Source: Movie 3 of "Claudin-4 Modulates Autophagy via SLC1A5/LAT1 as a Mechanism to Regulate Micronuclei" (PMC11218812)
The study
The authors raise or lower claudin-4 in human ovarian cancer cell lines and examine autophagy and micronuclei (small DNA-containing bodies separate from the main nucleus, used as a sign of genome instability).

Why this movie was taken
It is one of four movies from live confocal imaging of OVCAR8 cells overexpressing claudin-4 and carrying the tandem reporter GFP-mCherry-LC3, with DNA stained by Hoechst. Movies 1, 2 and 4 are labelled Hoechst, GFP and merge; this one is the mCherry channel alone (red on black). LC3 localises to autophagosomes; GFP is quenched when they fuse with acidic lysosomes, while mCherry is not. DNA is not shown in this channel. The small field is probably the region around one micronucleus analysed in the paper's figure, but the movie caption does not confirm this. Single panel, 30 frames, 91 by 91 pixels; frame interval and scale are not given.

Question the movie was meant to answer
Where are the mCherry-LC3 signals in this region, and how, if at all, do they change position, shape or brightness over time?

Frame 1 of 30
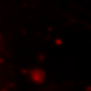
These OVCAR8 ovarian cancer cells are running autophagy, in which a membrane closes around cargo to form an autophagosome that then fuses with lysosomes for digestion. Lipid-conjugated LC3 sits on the autophagosome membrane, so the tandem reporter concentrates there. Because mCherry survives acid and GFP does not, this channel follows LC3 compartments both before and after lysosome fusion, but cannot by itself tell the two apart. The experiment asks whether cells with excess claudin-4 bring this machinery to micronuclei, and how it behaves there over time.

At the start, the cell holds mCherry-LC3 in very unequal compartments. The largest, about 5 µm across, has a brighter core set off-centre and lies about 2 µm from the main nucleus. The companion Hoechst movie shows a faint round DNA signal in the same place, far weaker than the nucleus, so the body is probably a micronucleus coated with LC3 or already taken into an autolysosome. It has no matching GFP spot, which fits an acidic compartment but does not prove one. A small punctum lies beside it, a fainter one sits a little way off, and a compact, bright, round vesicle stands alone on the rim of the main nucleus. Dimmer puncta are scattered around these. The nucleus fills much of the dark area. Weak diffuse signal along one side belongs to a region with much more reporter, probably a neighbouring cell, and is probably unconjugated LC3. One frame says nothing yet about movement or fusion.

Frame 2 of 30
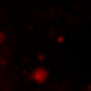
The LC3 compartments shift mostly together in this step, with smaller movements of their own on top. The large body and the lone vesicle both move the same way sideways by up to half a vesicle width (under 1 µm), and so do the main nucleus and the reporter-rich region beside it, so most of this is movement of the whole field. Against that shared shift, the vesicle between them, which appears to stay put, is really lagging, and the lone vesicle also climbs along the nuclear rim. Both residual movements could be motor transport or jostling by crowded cytoplasm.

The large body keeps its off-centre core, brightens slightly and now has a dim extension toward the side where the small punctum lies. That could be a vesicle docking or leaving, a tubule drawn from an autolysosome, or a neighbour overlapping it in projection. A dimmer punctum still sits beside the body, so fusion is not shown. The stationary vesicle becomes tighter and brighter, and a faint punctum appears near it; both probably reflect movement into focus more than new LC3 recruitment. At the field's edge, a larger LC3 body comes into view.

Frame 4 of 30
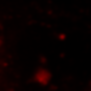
The large LC3 body, the vesicle beside it and a punctum farther out toward the field's edge shift together in nearly the same direction, by about 1 to 1.5 µm. The lone vesicle, the main nucleus and the reporter-rich region beside it share the sideways part of this, so the whole field is still moving. The lone vesicle differs only in moving the other way along the remaining axis, as the upper rim of the nucleus does, so it probably rides on the nuclear surface.

The body's core dims over successive frames and its neighbour fades and elongates, while the lone vesicle loses little. Uniform bleaching would not be so selective, and mCherry tolerates acid. The DNA signal inside the body holds steady meanwhile, so the whole body has not left focus; its LC3-rich core tilting out of the plane is likeliest, though lysosomal breakdown remains possible. The body's dim extension persists, which makes a chance overlap less likely and a tubule or tethered vesicle somewhat more so.

The two faint puncta beside the body are lost, with no visible contact to suggest fusion, while one below the lone vesicle gradually brightens. The smallest vesicles rearrange too much between frames to be followed individually.

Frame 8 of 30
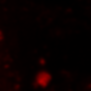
The large LC3 body keeps its mCherry signal while changing its outline. It dims through frame 6, then recovers, and by frame 8 it is rounder and brighter than at frame 4, with its off-centre core visible again. The neighbouring vesicle tightens and brightens at the end too, and the DNA signal inside the body rises with its mCherry from frame 6 to frame 8, suggesting that they returned toward focus together; the recovery weakens my earlier suggestion of lysosomal breakdown. The body and the vesicle stay separate at nearly the same distance, so they have not fused.

A knob builds on the corner of the body that faces its neighbouring vesicle, on the flank turned away from the main nucleus. It stands out in frame 6 and is gone in frame 7. A vesicle could have docked and merged, but a retracting bulge or an overlapping vesicle fits equally well. The older extension changes shape and ends short and faint.

The lone vesicle fades abruptly at frame 5 while shifting sideways and is lost soon after, whereas the punctum below it fades more gradually. Both probably left the focal plane, since acidification alone should not quench mCherry; rupture or degradation cannot be excluded.

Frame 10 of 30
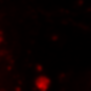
The large LC3 body and its neighbouring vesicle draw closer, by less than half the neighbour's width, while a dark gap still separates them, so they have not visibly fused. Most of their movement is shared: between frames 8 and 9 both shift the same way by about 1.5 µm, and so do two puncta on the far side and the reporter-rich region there, with the main nucleus moving partly along. That points to movement of the whole field rather than flow inside one cell. The vesicle's extra travel could be motor-driven transport or rotation of the pair.

The body's off-centre core brightens sharply at frame 9 and stays bright, while its dim extension fades almost completely. The DNA signal inside the body does not brighten in that step, so the core turning or tilting into the plane fits better than the whole body refocusing; gain of LC3-loaded membrane is possible. By frame 10 the body reaches the field's edge, so its full outline is no longer visible.

Farther away, beside the rim of the main nucleus, a diffuse patch sharpens into a round punctum at frame 10. A vesicle moving into focus is likeliest, perhaps the lost lone vesicle; new LC3 recruitment is possible, and mCherry alone cannot decide.

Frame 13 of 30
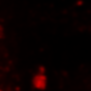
The large LC3 body and its neighbouring vesicle come into apparent contact. Until frame 12 they slide past each other sideways by about one vesicle width in opposite directions. Then the body shifts toward the vesicle, and by frame 13 the vesicle is drawn out toward it and a dim bridge of mCherry-LC3 replaces the dark gap. A nearby punctum barely moves, so shared drift cannot explain the approach; separate motor pulls or rotation of the pair could. The bridge may be docking or early fusion, but overlapping blur fits too, and both compartments remain distinct.

The body also becomes more compact, and a second bright spot emerges on its vesicle-facing side, beginning before the apparent contact. LC3 from this vesicle therefore probably did not supply it; a subcompartment turning into focus is likelier, which favours a clustered or internally uneven body.

The distant punctum that sharpened at frame 10 is gone by frame 11, so it was probably only passing through focus.

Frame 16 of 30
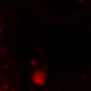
A new LC3 vesicle comes toward the large body, while the earlier contact does not resolve into a visible merger. Two puncta appear in the LC3-poor area at frame 14, one elongated. Only one is evident at frame 15, and by frame 16 a tighter, brighter vesicle lies about two vesicle widths closer to the body. If this is the same vesicle, it travels opposite to the body's slow shift away from the field's edge, so shared drift cannot explain it; motor transport along microtubules is probable. With two candidates at frame 14, its identity is uncertain, and the puncta could have merged or one could have left focus.

The original neighbour dims from frame 14, keeps its faint bridge through frame 15, then sits sideways, dimmer still, off the body's corner. The body gains no obvious mCherry and its second bright spot fades. This weakens early fusion in favour of transient tethering or overlap, with focus loss likely, though partial transfer remains possible.

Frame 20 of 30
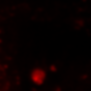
The new LC3 vesicle does not dock with the large body. It backs away by about one vesicle width at frame 17, dims, and is no longer identifiable by frame 18, so the approach I described was brief. Bidirectional motor transport would explain such a reversal, though passage of different vesicles through focus is possible.

Beside the body's corner, faint LC3 signal gives way at frame 18 to a bright two-lobed structure, either two touching vesicles or one stretched one. By frame 19 a single round punctum remains where the outer lobe was, with a clear gap from the body. The lobes may have merged, or the inner one may have left focus or joined the body; the punctum gains no obvious mCherry. Its link to the original neighbour is uncertain.

The body persists, and its core brightens only at frame 20, on the side away from the punctum, favouring refocusing over delivery of LC3. A distant vesicle sharpens at frame 18, then blurs, probably also crossing focus.

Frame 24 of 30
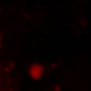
The large LC3 body drifts by less than 1 µm through frame 23, then moves farther from the field's edge by about a quarter of its width (1.5 µm) at frame 24. The small neighbouring punctum moves partly the same way, but the vesicle near that edge, the main nucleus and the reporter-rich region do not. This argues against stage drift and for a local pull or cytoplasmic flow carrying the pair, probably along the cytoskeleton.

The core stays distinct through frame 23, though the outline becomes more angular, and then spreads into a more even, dimmer signal as the body moves. The DNA signal inside the body hardly changes in that step, so the body as a whole stays near focus. Rotation of the core out of the plane, or blur from the movement itself, is likelier than LC3 redistributing within the body, given how often this core has dimmed and returned.

The punctum dims and elongates in frames 22–23, then tightens again, still across a clear gap. Nothing suggests it is feeding LC3 into the body. Other vesicles come and go, while the body alone persists, consistent with a long-lived autolysosome holding DNA or an LC3-coated micronucleus.

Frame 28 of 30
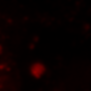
A pair of LC3 vesicles appears in the LC3-poor area and comes apart. At frame 27 an elongated, two-lobed structure sits there with no clear precursor in frame 26. By frame 28 two dimmer puncta lie with a dark gap between them, the nearer one about one vesicle width closer to the large body, the other almost in place. Two touching vesicles parting, one pulled by a motor, is probable; fission of one stretched compartment is possible, and a different pair entering focus cannot be excluded.

The body moves slightly farther from the field's edge at frame 25, then nearly stops. Its core returns sharply then, supporting refocusing over LC3 redistribution at frame 24, and dims again by frame 28. A tapered end facing the edge persists, suggesting a real bulge or clustered vesicle.

The neighbouring punctum is lost at frame 25 without visible contact, and the vesicle near the edge fades by frame 28. Vesicles on the far side stay bright, so uniform bleaching is unlikely and focus loss likelier.

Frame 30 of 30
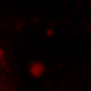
The pair of LC3 vesicles may have travelled on together, but this is uncertain. At frame 29 a two-lobed structure lies about three vesicle widths (6–7 µm) farther from the large body, and by frame 30 a single, rounder and brighter punctum sits about one width farther along, at the rim of the main nucleus. If these are the same vesicles, motors carried them away and they touched again, which weakens fission at frame 28. They may then have fused, but overlap, one leaving focus, or a different vesicle arriving would look the same, and the long step leaves identity open.

The large body hardly moves meanwhile and keeps its core and tapered end, so drift cannot explain that step. On the far side, one vesicle sharpens at frame 29 and is dim by frame 30.

Across the movie, one slow LC3 body persists among mobile, transient vesicles, with no confirmed delivery into it. The companion movies place a round DNA signal inside it, clearer now than at the start, and a local lack of GFP. A micronucleus held in, or coated by, an LC3 compartment is probable. Acidity is likely, but GFP could also simply be excluded, so a pH or lysosome marker is still needed.

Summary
Autophagy encloses cargo in LC3-coated autophagosomes that then fuse with lysosomes. Because mCherry resists acid, this channel follows LC3 compartments before and after that fusion without separating the two. One large, unevenly loaded LC3 body, about 5 µm across, persists through all 30 frames. The companion Hoechst movie shows a round DNA signal inside it, beside but separate from the main nucleus, and the GFP movie shows less signal there than around it. It is therefore probably a micronucleus held in an acidic autolysosome or coated with LC3. The body drifts toward the field's edge by frames 10–13, partly with the whole field, then moves back past its starting point by frame 25, staying within about one body width. Its mCherry falls through frame 6, peaks near frame 13 and ends lower. Many of the short-lived changes fit focus or rotation, but the late fall from that peak comes while the DNA signal is no lower than it was then, so some loss of mCherry-LC3 is possible.

Smaller vesicles are more transient. The lone round vesicle of frame 1, on the nuclear rim, is lost after frame 5. A neighbour approaches the body, and a faint bridge links them at frames 13–15 before it dims and sits aside, without a clear merger. Other vesicles approach and back away (frames 16–17) or separate and perhaps rejoin (frames 27–30), probably by microtubule transport, although unseen movement through focus makes their identities uncertain.

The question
MCherry-LC3 lies mainly in one large body that coincides with DNA, with smaller vesicles around it, along the nuclear rim and in a reporter-rich region, probably a neighbouring cell. The body's position, outline and brightness change modestly (frames 1, 8, 13, 24 and 30), while small vesicles appear, move or vanish between frames. The closest approach to the body is at frames 13–15, and no delivery of LC3 is confirmed.

The mCherry channel alone could not show the DNA; the companion channels of the same field do. They do not show whether LC3 surrounds the micronucleus or fills a compartment with it. Missing GFP fits acidity but also exclusion, and without a frame interval speed is unknown. Without a control cell, the movie cannot show an effect of claudin-4.

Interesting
The body's DNA signal rises more than threefold, against about a quarter for the main nucleus, while its GFP deficit deepens. The body settling into the focal plane is the simplest reading; growing access of Hoechst to its DNA is another. Crosstalk from mCherry is unlikely, since bright small vesicles give no matching Hoechst. In mouse fibroblasts, micronuclei colocalise with LC3B and acidic vesicles (PMC10112964), so autophagic uptake is plausible. Z-stacks with LAMP1 and a nuclear envelope marker would test it.

The neighbour's bridge at frames 13–15 ends without visible merger. It could be brief tethering or partial exchange, but overlap in projection fits too; confidence is low. Fast z-stacks, with photoactivated LC3 in one compartment, would test for transfer, and depleting HOPS or syntaxin-17 would test the fusion machinery.

Vesicles enter the LC3-poor area at frames 14–16 and 27–30. Hoechst places them in sparsely occupied cytoplasm beside the main nucleus, reaching its rim at frame 30. Two GFP dots lie 2–3 µm from the pair at frame 14, perhaps neighbouring unacidified vesicles or the same ones moving between channel exposures. A microtubule label with nocodazole and simultaneous two-colour imaging would resolve this.

